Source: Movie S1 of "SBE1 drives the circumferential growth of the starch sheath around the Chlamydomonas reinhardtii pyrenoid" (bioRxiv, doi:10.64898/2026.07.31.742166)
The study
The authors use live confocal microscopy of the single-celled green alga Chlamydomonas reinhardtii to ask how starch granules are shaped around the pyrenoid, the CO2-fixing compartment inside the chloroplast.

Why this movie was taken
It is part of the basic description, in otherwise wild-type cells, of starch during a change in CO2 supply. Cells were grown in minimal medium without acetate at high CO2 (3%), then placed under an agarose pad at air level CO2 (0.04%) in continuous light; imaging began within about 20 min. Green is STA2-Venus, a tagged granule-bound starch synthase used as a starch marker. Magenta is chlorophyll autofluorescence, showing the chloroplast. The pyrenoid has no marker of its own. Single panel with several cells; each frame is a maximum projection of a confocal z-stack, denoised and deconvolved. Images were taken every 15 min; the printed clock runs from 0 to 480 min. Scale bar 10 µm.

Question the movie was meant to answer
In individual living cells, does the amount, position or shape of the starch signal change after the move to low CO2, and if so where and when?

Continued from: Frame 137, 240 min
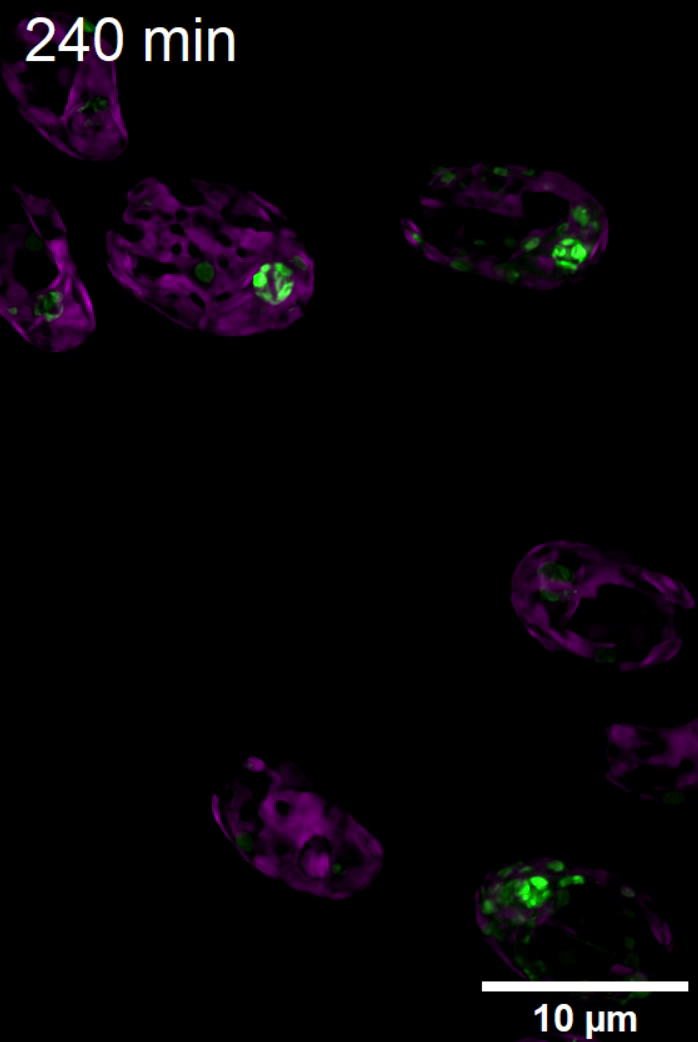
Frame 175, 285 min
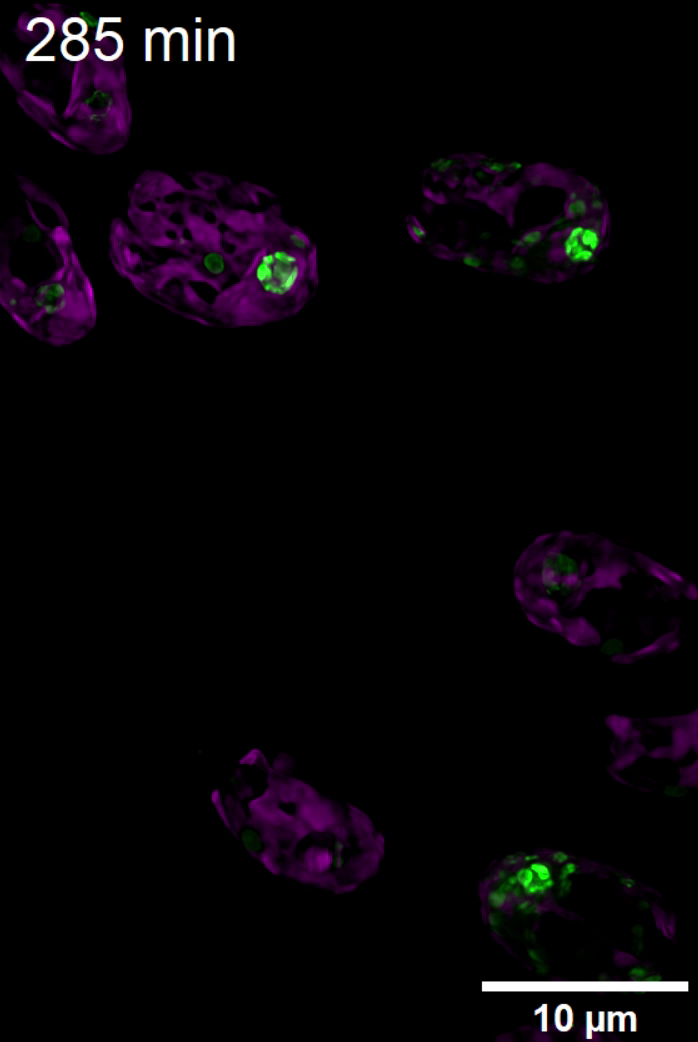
The cells keep refining the starch around their pyrenoids, and a fifth and sixth cell show the same arrangement. In the intermediate cell, the shell keeps its size, but by 285 minutes plates line its edge around a dimmer interior, as expected for starch enclosing an unlabelled matrix; a changed viewing depth could also reveal this. The upper packed cell's basal starch becomes a rounder rosette of wedge-like plates with dark seams, while a neighbouring stromal granule dims. The cell at the upper left resolves a small ring around a dark centre. The right-hand cell's closed sheath keeps its width and its signal rises slightly, and the leftmost cell's cluster is round and seamed.

The lower packed cell's base shows two rounded, rim-bright bodies side by side with smaller pieces, all within a compact group under 2 µm across. These could be plates seen face-on, so the group still fits a sheath viewed from another angle. Stromal granules persist in both packed cells, so any transfer of carbon is incomplete. The forward disc in the intermediate cell is rim-bright again, as it has been on and off, with no lasting change in size or brightness.

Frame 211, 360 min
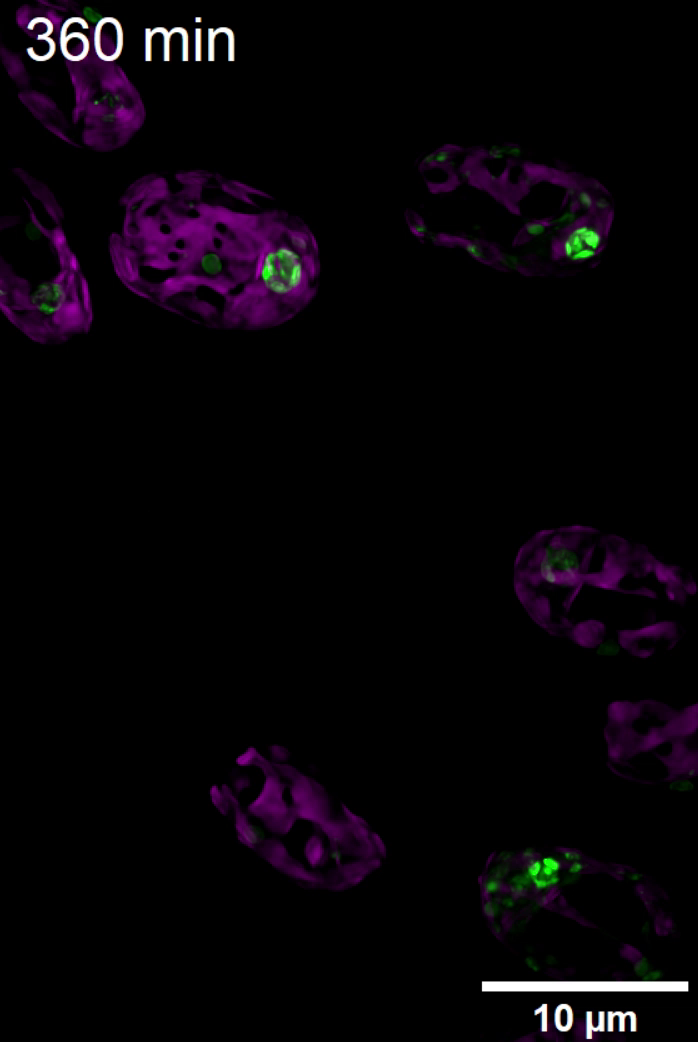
The cells now mostly maintain a built pyrenoid sheath while stromal starch signal keeps falling. The intermediate cell's shell holds its diameter, about 2 µm, over these 75 minutes, with plates, dark seams and a dimmer interior persisting as the cell shifts slightly. This makes a hollow sheath around an unlabelled matrix more convincing. Its total STA2-Venus slips by about a tenth, so the sheath is no longer gaining label; bleaching of older plates or sampled depth could cause this without starch loss. A small stromal granule beside that shell fades steadily, while the forward disc keeps its size and brightness.

The upper packed cell loses signal from several lobe granules yet keeps a rosette of sharply separated, wedge-like plates. The lower packed cell shows a compact rosette of plates, clearest at 300–330 minutes, as its surrounding granules dim. Starch turnover probably contributes, but bleaching and lost STA2-Venus remain possible.

The right-hand cell's sheath gains signal, so bleaching does not dominate everywhere. The leftmost cell's sheath becomes fuller and rounder; the upper-left cell's ring breaks into arcs, perhaps through rotation.

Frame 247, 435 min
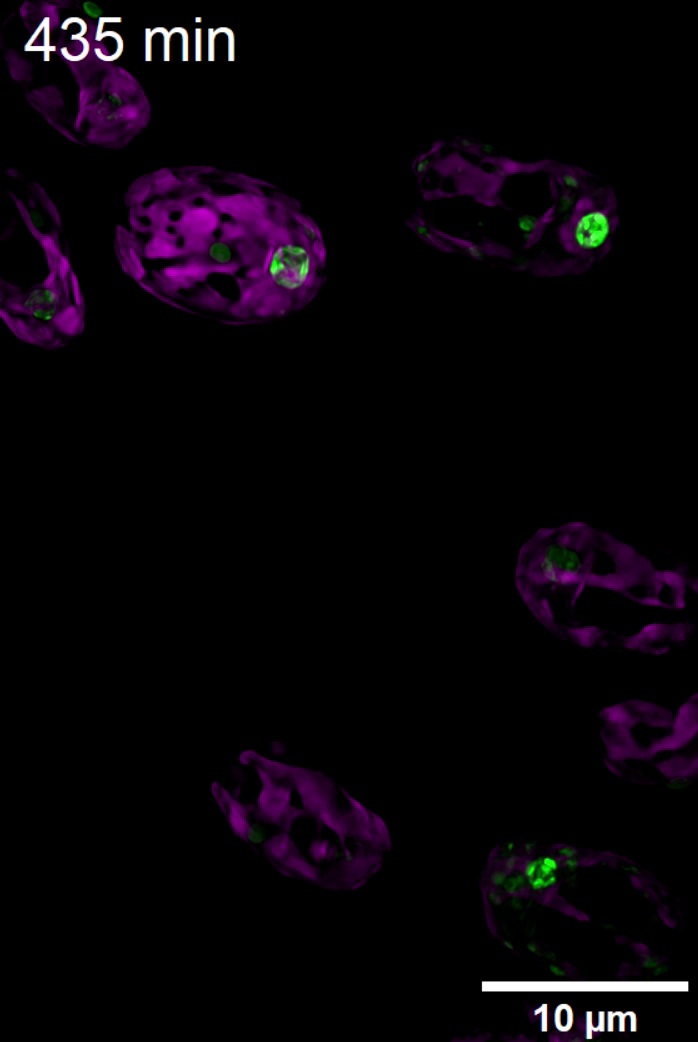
The cells are finishing the shift towards pyrenoid starch, most clearly in the upper packed cell. Its wedge-like plates close into a rounder, compact sheath pierced only by small dark gaps, and the sheath's signal holds or rises, while STA2-Venus in the lobe granules goes on fading gradually, to about two-thirds of its level 75 minutes earlier. Bleaching alone should affect both pools, so stromal starch breakdown or loss of tagged enzyme from those granules probably contributes. Whether the released carbon feeds the plates cannot be seen.

The intermediate cell's shell keeps its 2 µm diameter and angular plates even as the cell turns and swings back, so its sheath is a stable, near-complete structure, but its STA2-Venus is now about a third below its 210–225-minute level. The lower packed cell's rosette also dims while keeping its size. Older plates may be bleaching, or enzyme may be leaving them; unchanged outlines argue against the sheath dissolving.

The leftmost cell's sheath stays round, with two brighter poles, and the right-hand cell's sheath stays faint but closed. In the lower starch-poor cell, the dark rim around the basal chlorophyll patch has opened into a wide gap, so it is a hole in the chloroplast rather than a poorly labelled sheath.

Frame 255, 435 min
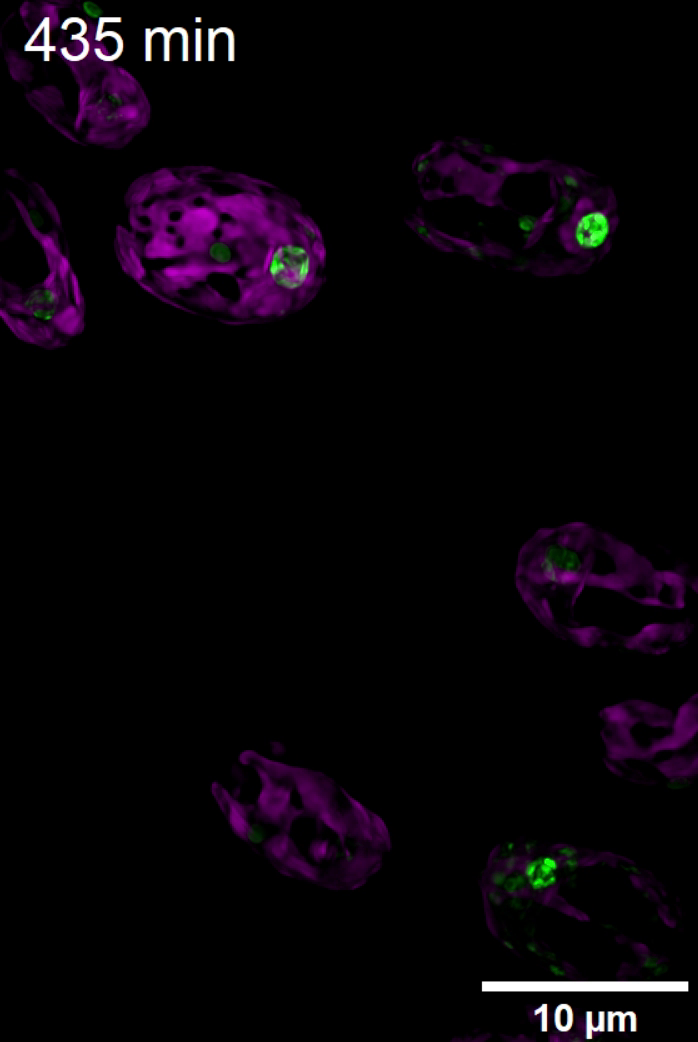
The cells show no change, because the clock still reads 435 min and this is the same time point held on screen. It adds nothing about the rate of starch gain or loss.

The held view does let two structures be compared within the intermediate cell. Its forward disc is a single smooth, dim oval about 1 µm across, whereas the starch at the base is an angular shell of flat-looking pieces meeting at seams. The disc has kept its size and brightness for hours while nearly every stromal granule in this cell faded, and other cells carry one like it, so it is probably the eyespot rather than a surviving granule. The shape of the plates fits growth confined between the pyrenoid matrix and neighbouring plates; the few remaining stromal granules, such as the one near the sheath in the upper packed cell, are small and rounded, as expected where growth is not so confined.

Some chlorophyll signal shows within the shell's outline. It could come from thylakoid tubules inside the pyrenoid, but thylakoids above or below the shell would look the same in projection.

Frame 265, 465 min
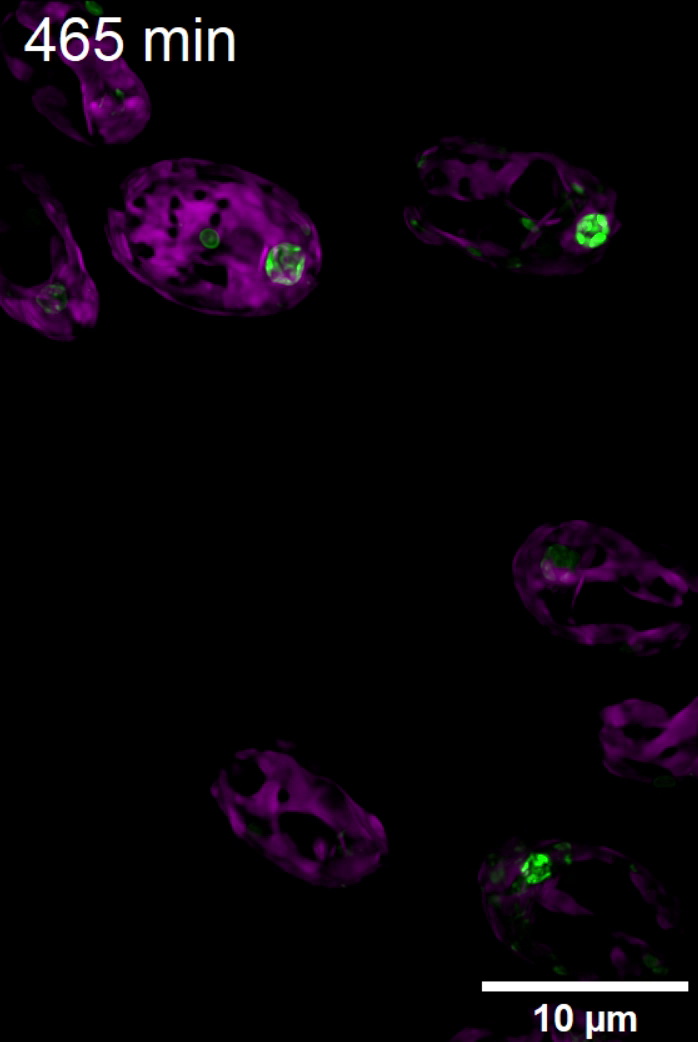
The cells are maintaining their pyrenoid sheaths, and the leftmost cell gives its clearest view of one. Its basal STA2-Venus forms a thin rounded outline at 450 and 465 minutes, crossed by fine lines that may be plate edges, at the same size as the rounded sheath seen earlier. The dim disc in the same cell's lobe, its probable eyespot, fades over both steps as the cell shifts, which more likely reflects tilt or depth than breakdown.

The intermediate cell's shell keeps its diameter and the upper packed cell keeps its seamed sheath, so growth has slowed or stopped at this resolution. In the lower packed cell the rosette keeps its plates, and several nearby granules dim further, in line with the earlier stromal loss.

The intermediate cell's forward disc is again rim-bright, a recurring change that probably tracks sampled depth. In the lower starch-poor cell the matching disc is dimmer at 450 minutes but still present, and only a trace of basal speck signal is left.

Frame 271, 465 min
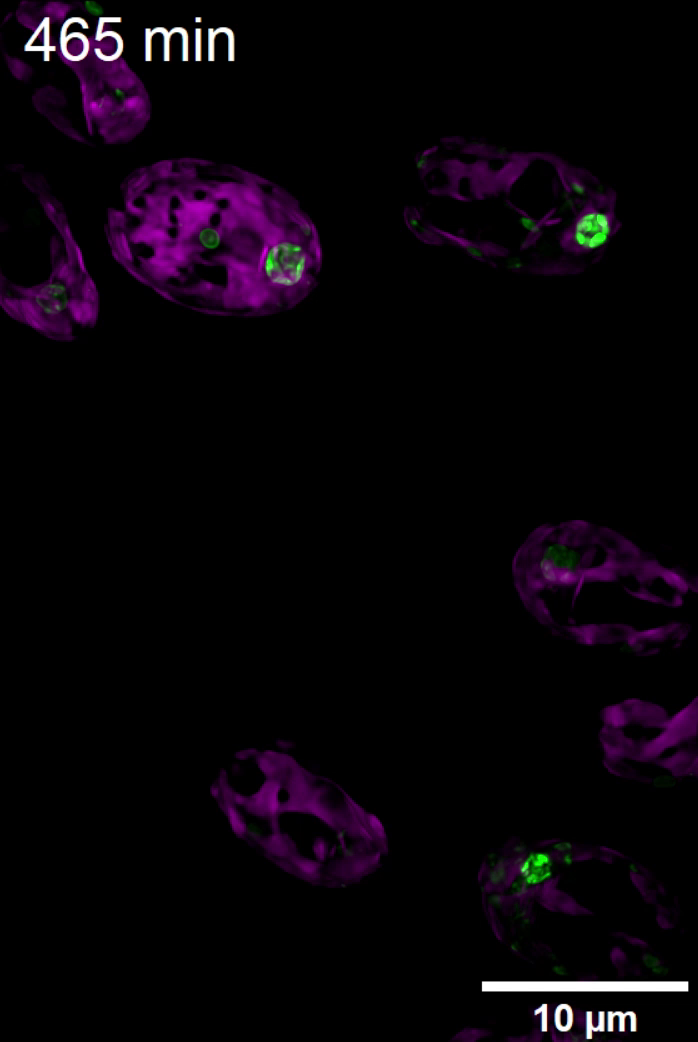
The cells show no change, because the clock still reads 465 min and this is the same time point held on screen. It adds nothing about whether the sheaths are still growing or stromal starch is still being lost.

The held view does allow a comparison between cells. The bright rosettes of the two packed cells, the intermediate cell's shell, the leftmost cell's thin outline and the right-hand cell's faint sheath are all roughly 1.5–2 µm across, although their STA2-Venus brightness differs greatly. That is about the size of a pyrenoid, so the Rubisco matrix probably sets how large the sheath becomes, while brightness depends more on plate thickness and on how much tagged enzyme each cell makes. Small stromal granules still lie in the lobes and near the rosettes of both packed cells, so the shift in starch signal toward the pyrenoid is strong but incomplete.

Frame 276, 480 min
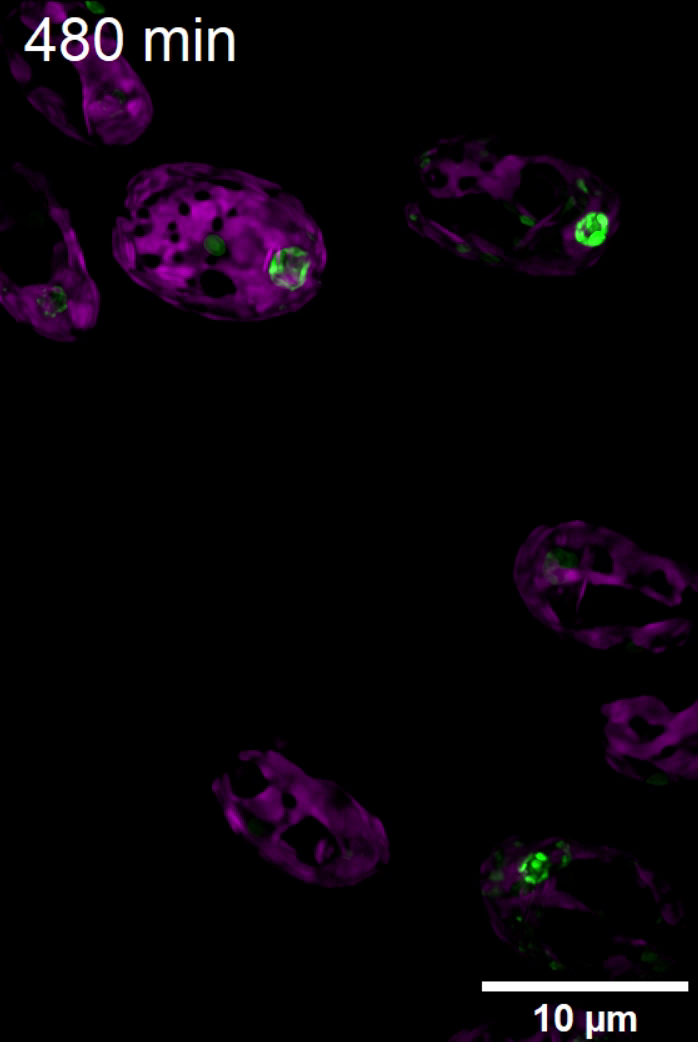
The cells end the recording maintaining their pyrenoid sheaths rather than building them further. The intermediate cell's shell keeps its diameter, with flat plates meeting at corners in a polygonal outline, as expected if plates grew over the matrix until they met. Its forward disc, the probable eyespot, turns from rim-bright to evenly filled as the cell shifts. The leftmost cell's thin outline now appears as a ring of small dots, perhaps plate edges seen from a new angle.

Both packed cells keep compact rosettes with dark gaps, and small stromal granules persist nearby; the upper rosette is as bright as ever, while the lower one has dimmed.

Over eight hours, then, starch signal shifted from scattered granules to a pyrenoid-sized sheath. Stromal signal fell mostly in the first two to three hours, starting within the first 45 minutes, and the sheaths of three cells took shape mainly between about 2 and 4 hours. The plates apparently formed in place, with no granules seen migrating. Stromal breakdown probably supplied some carbon, but enzyme relocation remains possible, and cells kept at high CO2 would be needed to attribute the shift to CO2.

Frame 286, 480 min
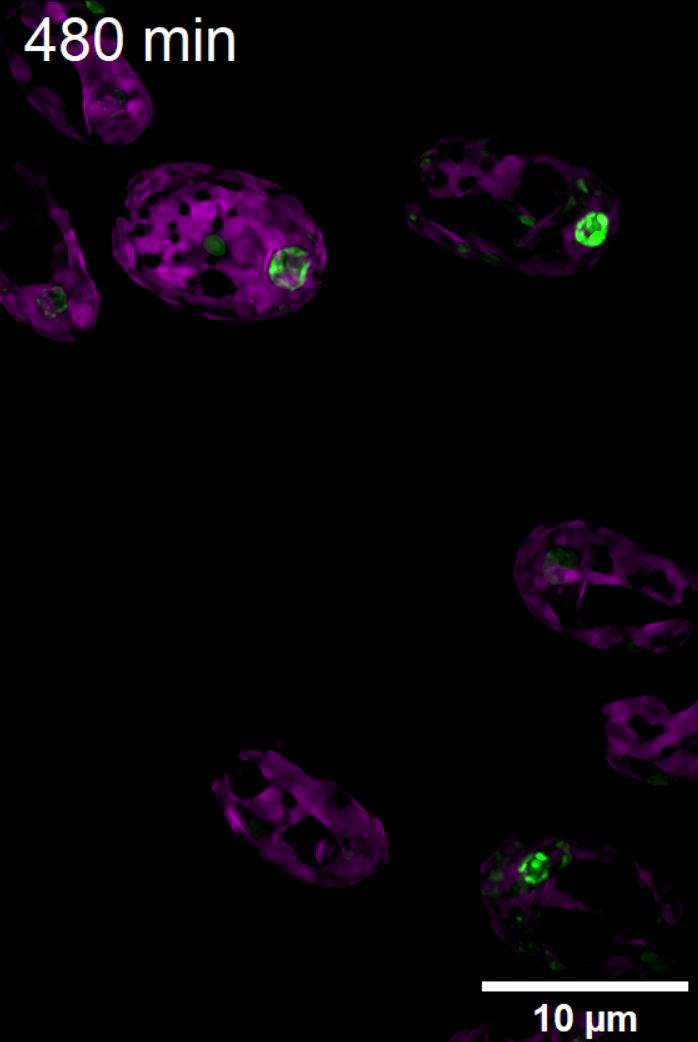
The cells show no change, because the clock still reads 480 min and the last time point is being held. It adds nothing about whether the sheaths or the remaining stromal granules would have kept changing.

The cells did not all take the same route. The two packed cells and the intermediate cell all lost most of their scattered starch signal; in the packed cells a sheath emerged from a crowded base, while the intermediate cell expanded basal pieces that were there at the start and filled the gap between them. The right-hand cell already had a thin closed sheath at 0 min and mainly thickened it. The lower starch-poor cell lost its granules without ever showing a labelled sheath.

The intermediate cell's chloroplast also contains many rounded gaps in chlorophyll without STA2-Venus. These are probably places where the chloroplast is perforated or pressed aside by other organelles, but poorly labelled granules, which also exclude thylakoids, could look similar. Loss of STA2-Venus alone therefore cannot prove that stromal starch was digested; a label-independent starch measurement would be needed.

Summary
Chlamydomonas fixes CO2 in the pyrenoid, a Rubisco matrix in the chloroplast base. When CO2 is scarce, starch plates around it are thought to limit CO2 leakage. STA2-Venus shows cells shifting toward this form of starch. At 0 min, two cells are packed with separate granules, the intermediate cell has a basal cluster of short pieces plus scattered granules, the right-hand cell already has a faint closed ring about 1.6 µm across, and one cell has only specks. Stromal signal falls from the start: by 45 min the small granules of the intermediate and lower starch-poor cells have lost nearly half of it at steady chlorophyll, and most of the stromal loss comes in the first two to three hours. From about 75 min thin new plates appear in the gap of the intermediate cell's cluster, whose outline grows from about 1.7 to 2.0 µm and closes into a seamed shell by 165–180 min. Compact rosettes stand out in the upper packed cell by about 150–180 min and in the lower one by 225 min. No granules are seen migrating in, so plates probably grow in place. From then to 480 min, sheaths keep roughly constant diameters while the remaining lobe signal fades. Stromal breakdown may feed the plates, but the movie does not trace carbon.

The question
Partly answered. In individual cells, starch signal does change in position and shape. Both packed cells go from many scattered granules (0 and 45 min) to one compact basal rosette with few stromal granules (225 to 480 min). The intermediate cell loses its scattered granules and turns loose basal pieces into a curved shell by 180 min. The right-hand cell keeps and thickens a sheath present from the start, the leftmost cell's basal cluster rounds into one, and the lower starch-poor cell loses its granules without showing one. Starch amount remains uncertain. Stromal STA2-Venus falls strongly while several sheaths hold or gain, so uniform bleaching does not explain it, but enzyme loss or relocation and sampled depth could contribute. After about 225 min the intermediate and lower packed cells' sheaths also dim, by about a third to nearly a half, without shrinking, perhaps through bleaching of older plates. Pyrenoid position is inferred, and without a constant high-CO2 control, low CO2 cannot be shown to be the cause.

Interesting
1. At least four cells carry one dim disc, about 1 µm across and away from the base, which persists while stromal granules fade. It is probably the eyespot, seen through carotenoid autofluorescence, rather than starch; its number and size fit [PMC3276157]. Fairly high confidence; test with untagged cells, an emission spectrum or an eyeless mutant.

2. The lower starch-poor cell loses its stromal signal without a labelled sheath, so the two changes may be separable. It may build starch with too little STA2-Venus to see, or be unable to build a sheath. The dark rim around its basal chlorophyll patch, seen from about 180 min, opens into a wide gap by 480 min and is probably a hole in the chloroplast. Confidence is high in the signal loss, low in its meaning; test with a Rubisco marker plus a starch dye or electron microscopy.

3. The intermediate cell's chlorophyll signal roughly doubles and its open chloroplast network becomes fuller between 0 and 480 min, while the right-hand and lower starch-poor cells change little. This could reflect chloroplast growth or acclimation to the imaging light, though orientation and sampled depth also change. High confidence in the change, low in its cause. Test with whole-cell chloroplast volumes and high-CO2 controls under the same light.

